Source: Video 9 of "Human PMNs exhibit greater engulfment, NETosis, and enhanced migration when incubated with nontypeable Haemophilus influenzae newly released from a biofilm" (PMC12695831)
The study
The authors incubate human neutrophils (PMNs) from donor blood with nontypeable Haemophilus influenzae (NTHI) in three states: grown planktonically, collected from the medium above a biofilm, or newly released from a biofilm by a monoclonal antibody against DNABII matrix proteins. They compare how PMNs respond.

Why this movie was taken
It belongs to the set for clinical isolate 1728 (Videos 7-9). From the file order it is most likely the antibody-released population, but no caption or label confirms this. Bacteria were stained with green membrane dye FM 1-43 and red pHrodo, a pH-sensitive dye meant to fluoresce in acidic places such as a phagolysosome. They settled on glass for 30 min, then unlabelled PMNs were added and imaging began at once (100x, transmitted light plus fluorescence). Images were taken every 30 s, for a stated 20 min with this strain; the file has only 21 frames, so the interval between its frames is uncertain. Single panel, no clock or scale bar.

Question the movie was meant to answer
What do PMNs do over time when placed with these bacteria, in red signal, cell appearance and cell number in the field?

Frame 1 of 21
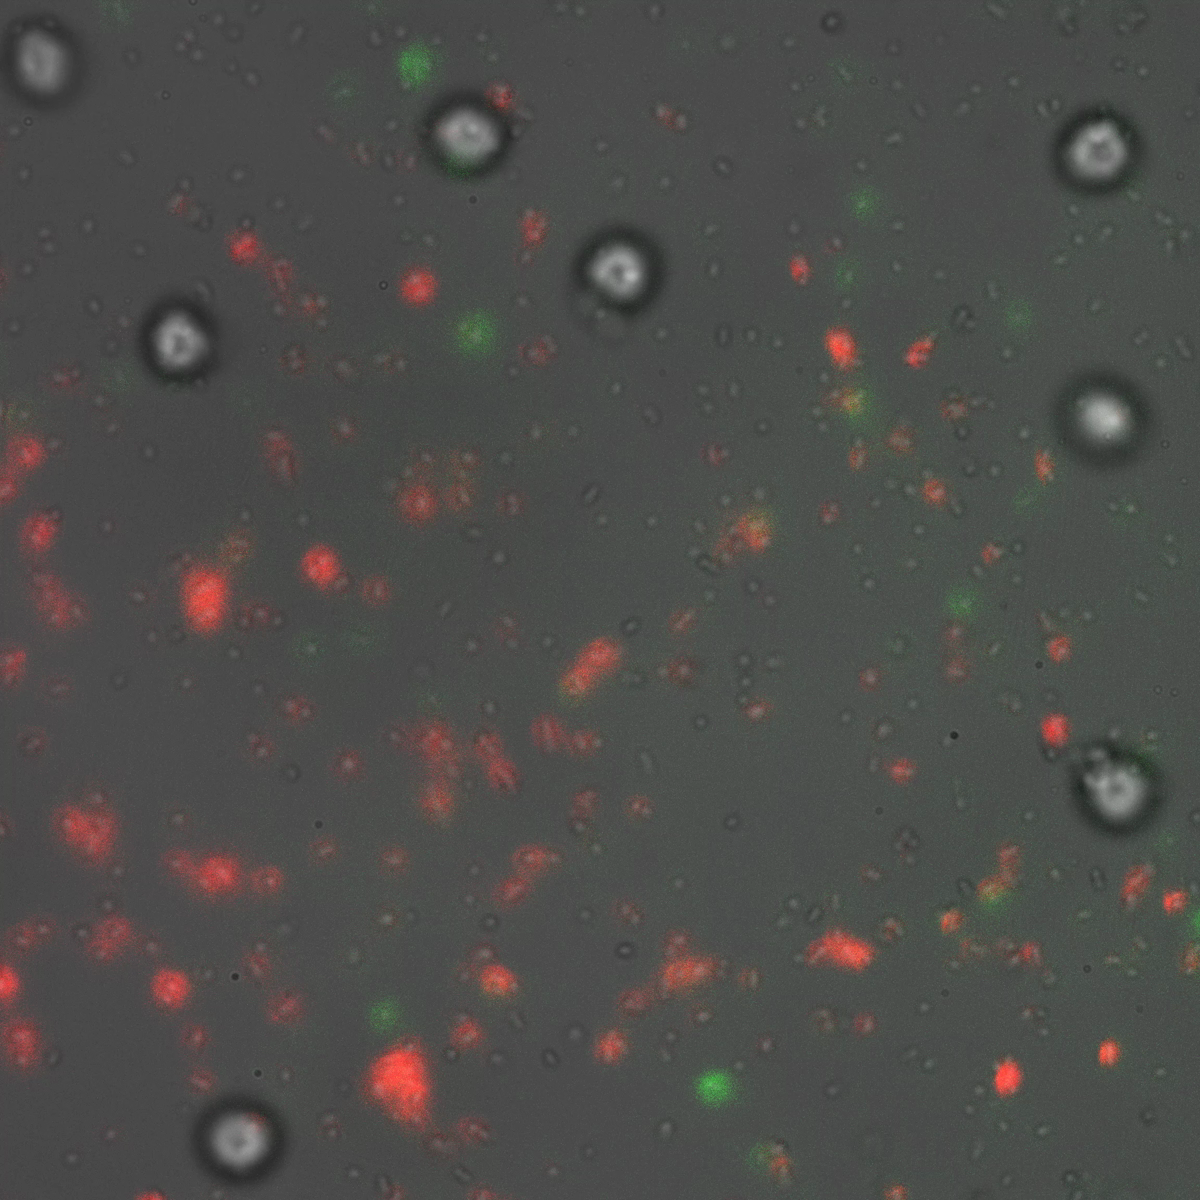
Human neutrophils have just met a lawn of nontypeable *Haemophilus influenzae* that settled on the glass, probably bacteria released from a biofilm by the anti-DNABII antibody, though no label confirms this. Neutrophils normally sense bacterial products and opsonins such as antibody or complement, then adhere, flatten, crawl and engulf their targets. Granules fuse with the new phagosome, bringing oxidants and proteases. In human neutrophils fed labelled yeast, the vacuole rose to about pH 9 and stayed alkaline for 20-30 min (PMC4401748), so uptake here need not brighten pHrodo at all.

Eight neutrophils are in view, all rounded and highly refractile with no broad lamellipodia, as expected of cells that are only now settling; one still sits above the others. In transmitted light the bacteria between them are mostly single or paired cells. Their fluorescence is well out of focus, so the broad pHrodo and FM 1-43 patches cannot be read as aggregates. A few particles touch neutrophil edges, but contact does not show engulfment.

Most pHrodo signal already comes from bacteria well away from any neutrophil, so it cannot report phagolysosomes here; residual dye fluorescence at neutral pH is the likelier source. Evidence of phagocytosis will need individual bacteria that pass from a neutrophil's edge into its body.

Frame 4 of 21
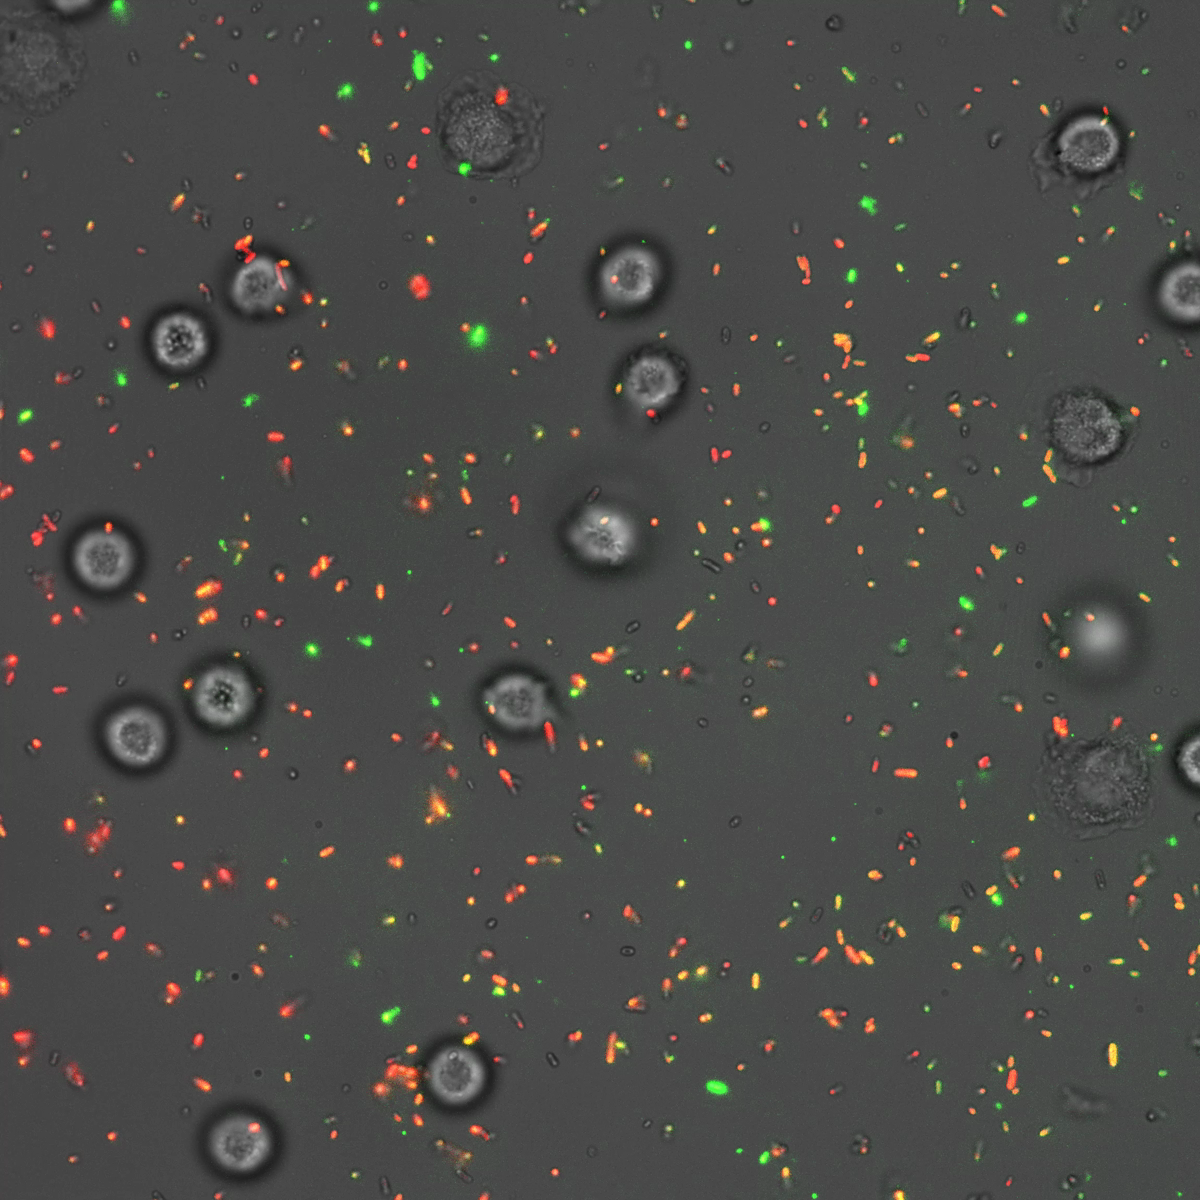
The first neutrophils to land are attaching and spreading while more settle out of suspension: about 20 are now in view, up from eight, including two not yet fully down. Four of the original cells have lost their refractile rim and become broad, thin and granular with ruffled margins, and another is extending a skirt. Most of this change falls within the last frame interval. In neutrophils, such spreading follows β2-integrin adhesion and actin-driven lamellipodia, which bacterial products or opsonins probably trigger here, though glass alone can do so. Other early arrivals remain round, so activation is uneven.

As the bacterial layer comes into focus, the labelled bacteria resolve into single rods and pairs with a few true clusters, and FM 1-43 marks many of them. Free bacteria carry pHrodo, and their apparent brightening is mostly this gain in focus, not acidification. Several neutrophils touch labelled bacteria, one landed beside a cluster, and two of the newly spread cells now have red bacterial groups at their margins. Bacteria over, under or inside a cell cannot yet be distinguished, and engulfment is not established.

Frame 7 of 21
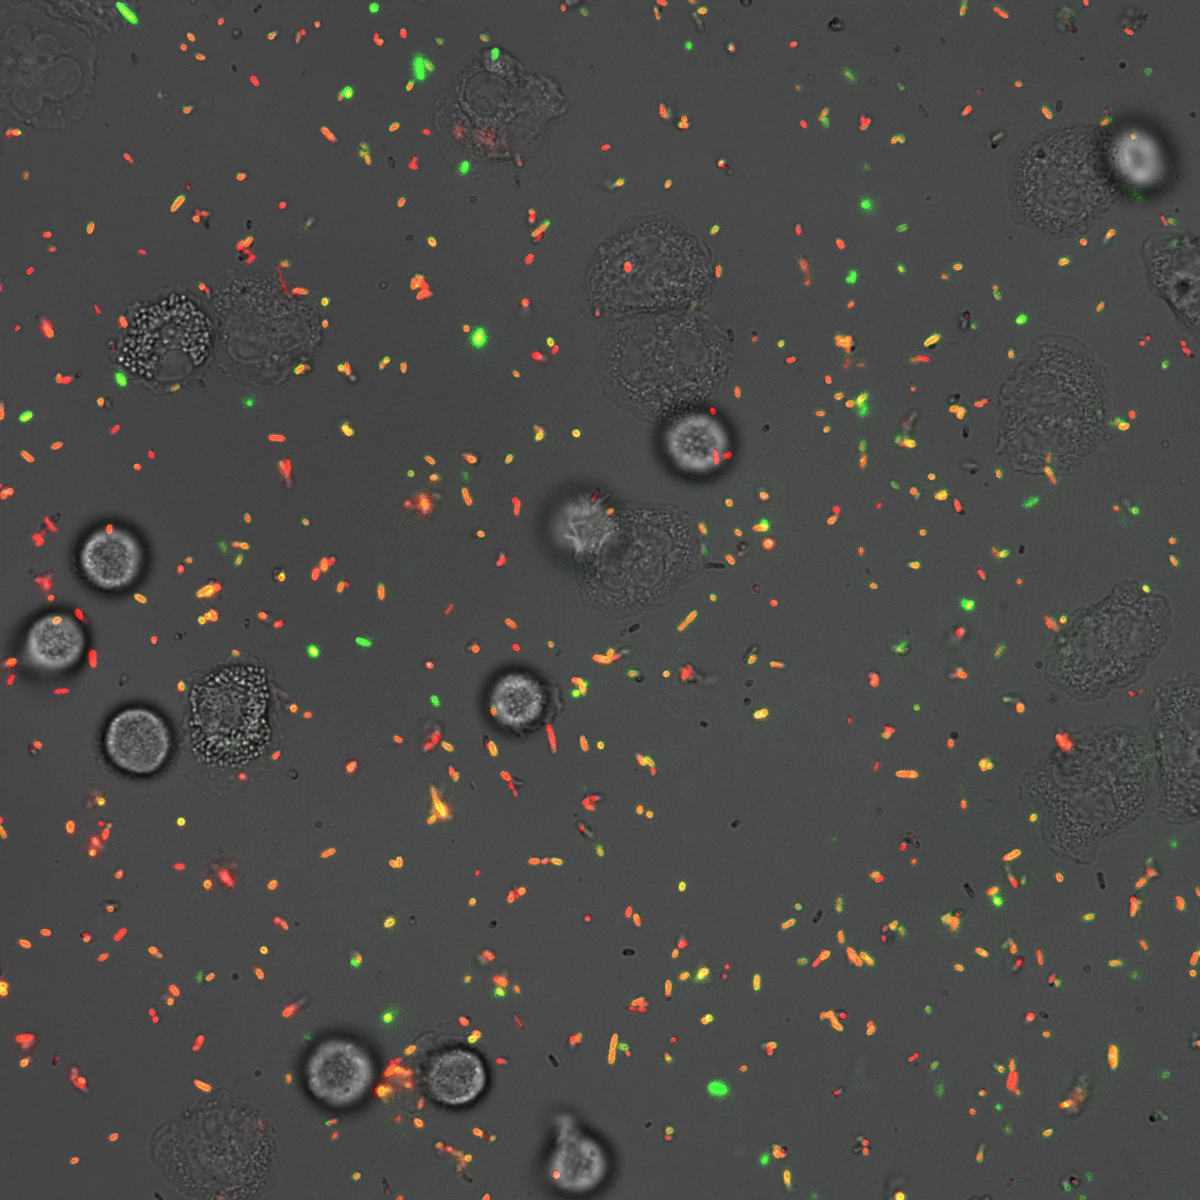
Spread neutrophils begin to shift the bacteria they touch, while free bacteria hold their positions. In one early spreader, a red bacterial group that lay at one margin goes faint as the cell flattens over that place, and blurred red patches then appear near the opposite margin. An FM 1-43-labelled rod at its edge now lies inside the outline. At another cell's margin, one of two rods swings round as the cell spreads. These bacteria may be held on the cell's surface and moved by the actin cortex, or already engulfed; either would carry them with the cell.

Spreading is now the majority response: about 15 of 25 cells are flat and granular, against roughly four of 20 before. Each cell switches at its own time, from refractile sphere to thin sheet within about one or two frames. Integrin engagement probably triggers actin-driven spreading, and unfolding of the wrinkled surface can supply the extra area (PMC5575107). New arrivals remain round.

Two flattened cells hold unusually coarse, refractile granules. These are probably eosinophils, which often contaminate PMN preparations, although vacuolated neutrophils could look similar.

Free bacteria look more completely pHrodo-labelled without touching neutrophils because they are coming into focus, not because phagosomes acidify.

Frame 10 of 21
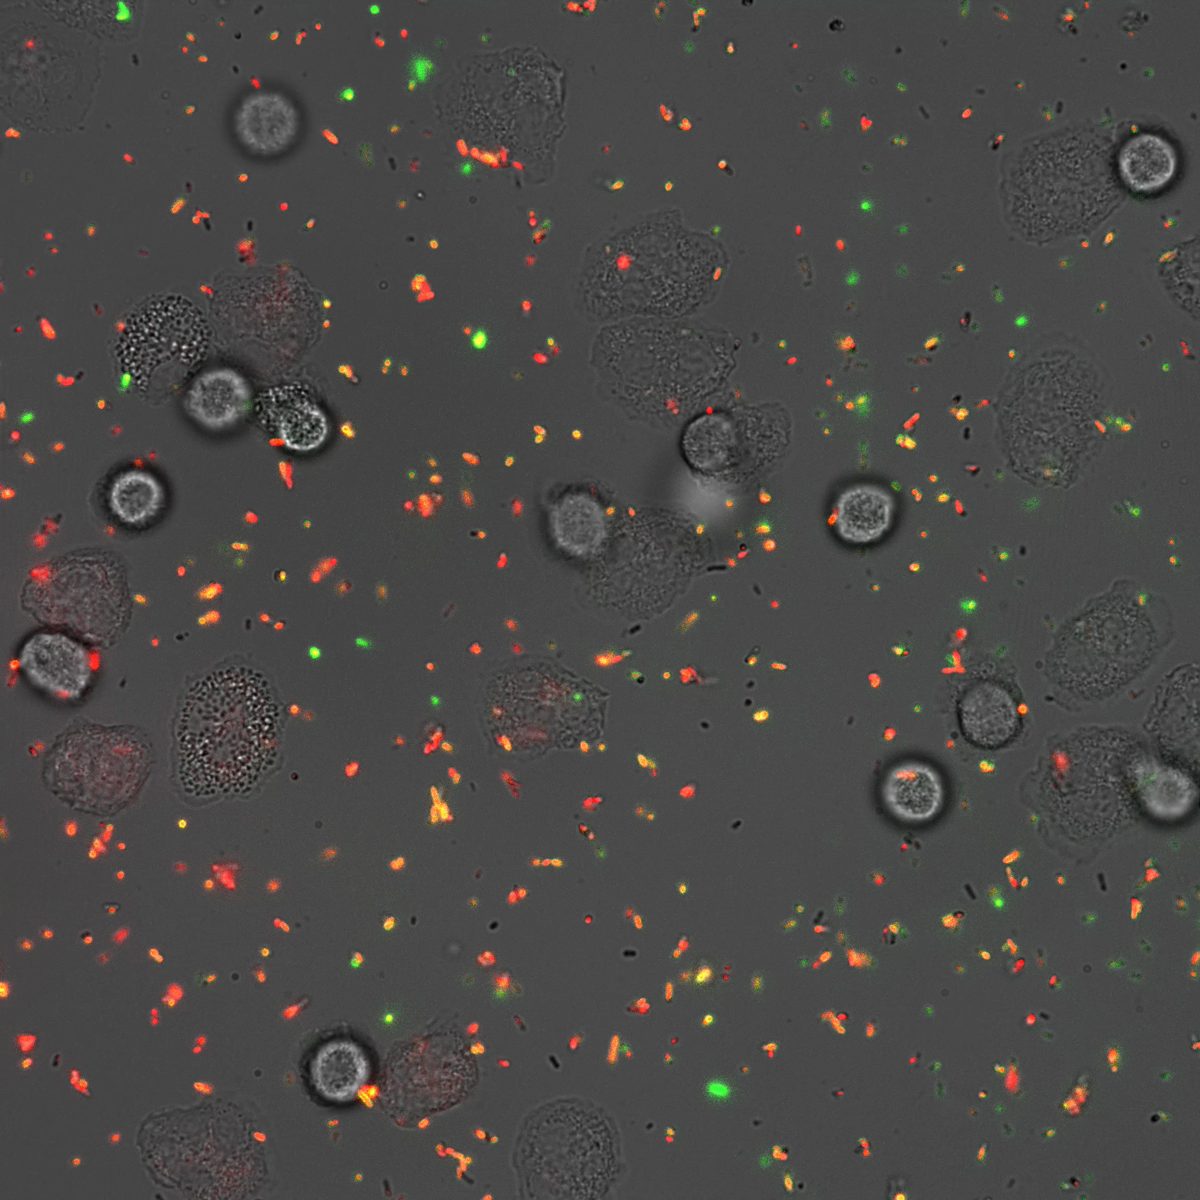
Neutrophils are now gathering bacteria from their edges. In the early spreader, the blurred patches sharpen into a row of four or five rods collected along one margin, and its FM 1-43-labelled rod is drawn well inside the outline, dimming as it goes. In another newly spread cell, a long rod that stood against the margin is half covered in one frame and a blur within the cell in the next. A cell that spread against a cluster leaves only a compact clump beside it. Free bacteria nearby stay put, so the cells are doing the moving, by surface transport, engulfment or both.

Separately, at least five cells gain a grainy red haze that was faint or absent three frames ago. It lacks rod shapes and appears within about two frames of spreading, so it is probably not whole bacteria in mature phagolysosomes. The hazy cells lie on one side of the field, and flat cells on the other side touch labelled bacteria yet stay dark. Autofluorescence, dye transfer or uneven red detection could explain that pattern better than uneven phagocytosis.

Cells continue to accumulate, to about 35 from 25, with over half flat. One newcomer showed coarse granules while still round, favouring eosinophils over vacuolation caused by spreading.

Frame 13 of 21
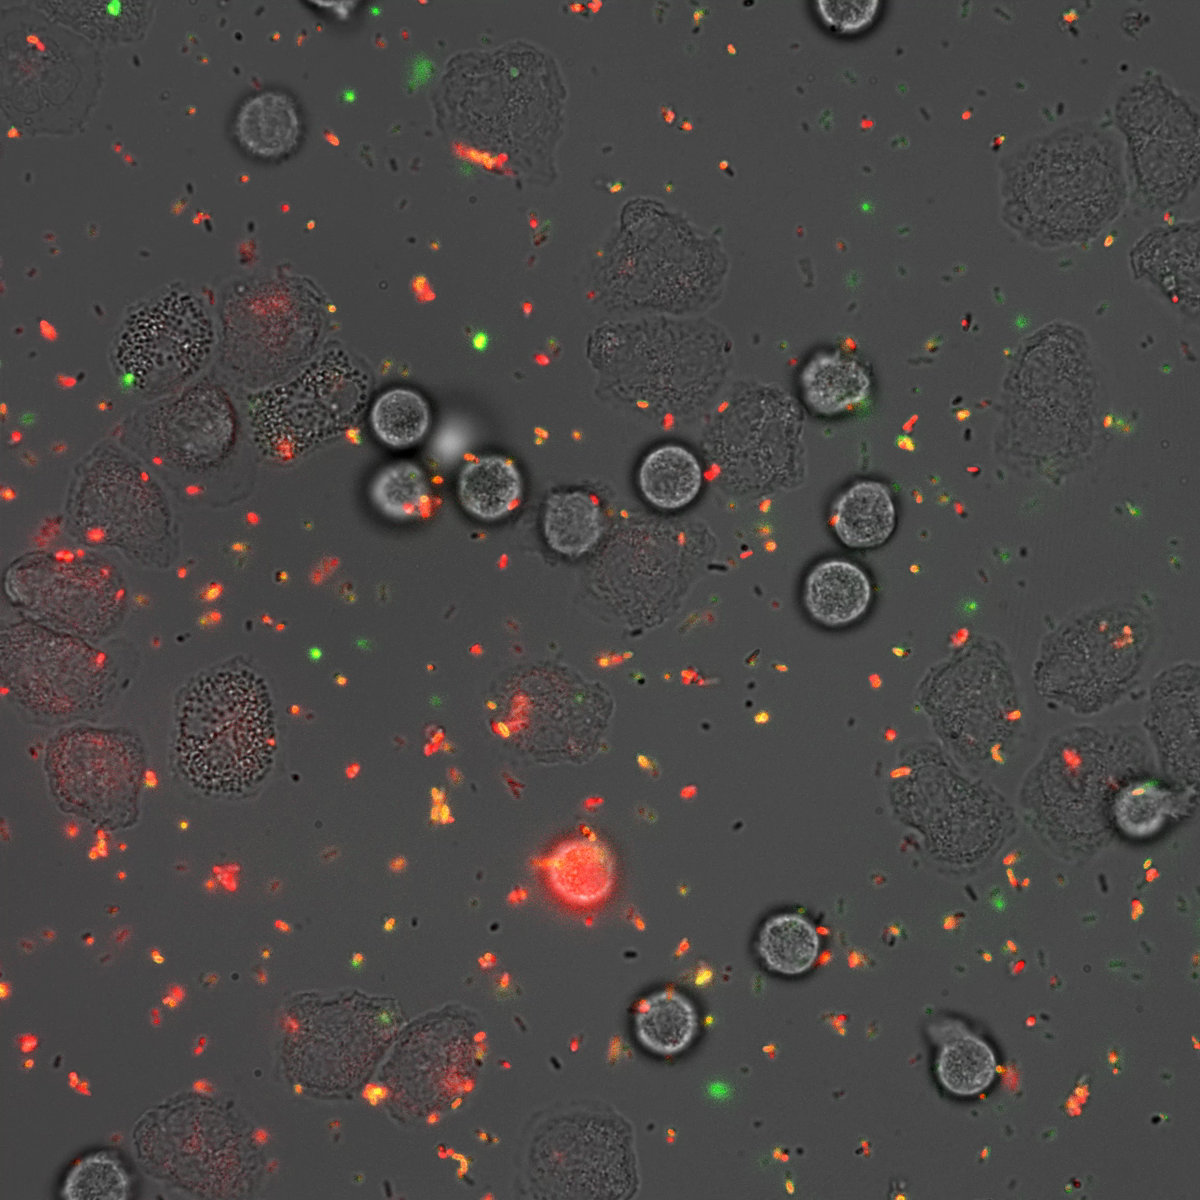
One neutrophil fills with intense red signal within a single frame of landing. The cell settling at that spot carried no red while still above the glass, so it was not loaded in suspension. Such rapid, uniform filling is unlikely to be phagocytosis, which loads discrete vacuoles progressively. Its membrane probably failed on or near contact, letting dye bind internal proteins and membranes. Bacteria touch its rim, but it does not spread.

The spread neutrophils behave differently: brighter patches emerge from the haze and move toward one margin. In the cell that took up the long rod, the patches already take on rod outlines there, one still carrying FM 1-43. They are therefore mainly displaced bacteria, not vesicles that are acidifying. In a further flat cell, rods vanish at one margin and rod-like spots appear near the opposite one. Rearward flow of the actin cortex could carry surface-bound bacteria this way, as could movement of phagosomes.

About 48 cells are now present, roughly 30 flat. The coarse-granuled newcomer flattened with its granules intact, supporting an eosinophil. A few cells stay round throughout. Many free bacteria dim where they lie as the focus rises above the glass, so lost label does not show clearance.

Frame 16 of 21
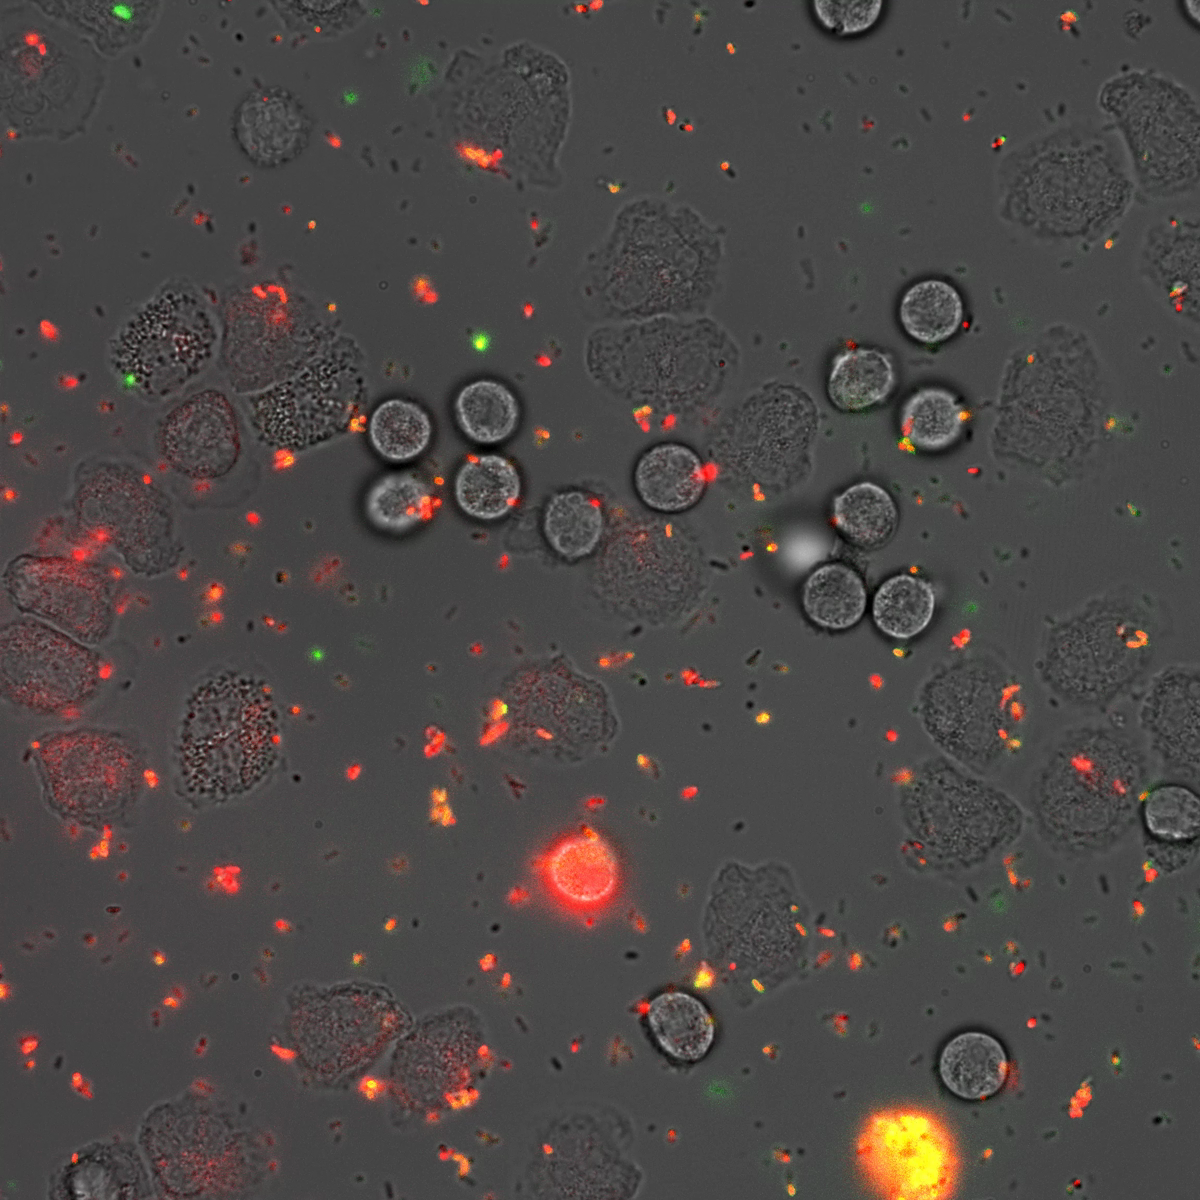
Bacteria gathered by spread neutrophils now stand out as whole rods. The cell that swept up the long rod leaves several rods at its retracting margin, and one single rod appears within its outline. In a neighbour of a coarse-granuled cell, the bright patch resolves into three rods near the edge, and two other flat cells hold rods well inside. Most single bacteria on the glass have blurred as the focus climbs, so rods that are sharp now probably sit higher, in or on the cells, and beneath the lamella is less likely. Raised free clumps also stay sharp, so engulfment is not proven.

A second intensely labelled body settles already carrying strong FM 1-43 and pHrodo signal while still above the focal plane. It is wider than any round neutrophil, lumpy, packed with dark rod-sized grains and without a smooth rim. It is more probably a bacterial aggregate, perhaps a biofilm fragment, than a dying neutrophil, though a cell coated with bacteria is possible. The first bright cell stays round, which supports damage over active phagocytosis.

Adhesion continues: just over 50 cells are present, over 30 of them flat. One long-rounded cell spreads fully within about two frames, so a delay need not mean incapacity. The central group is still round despite touching bacteria; contact alone is not sufficient.

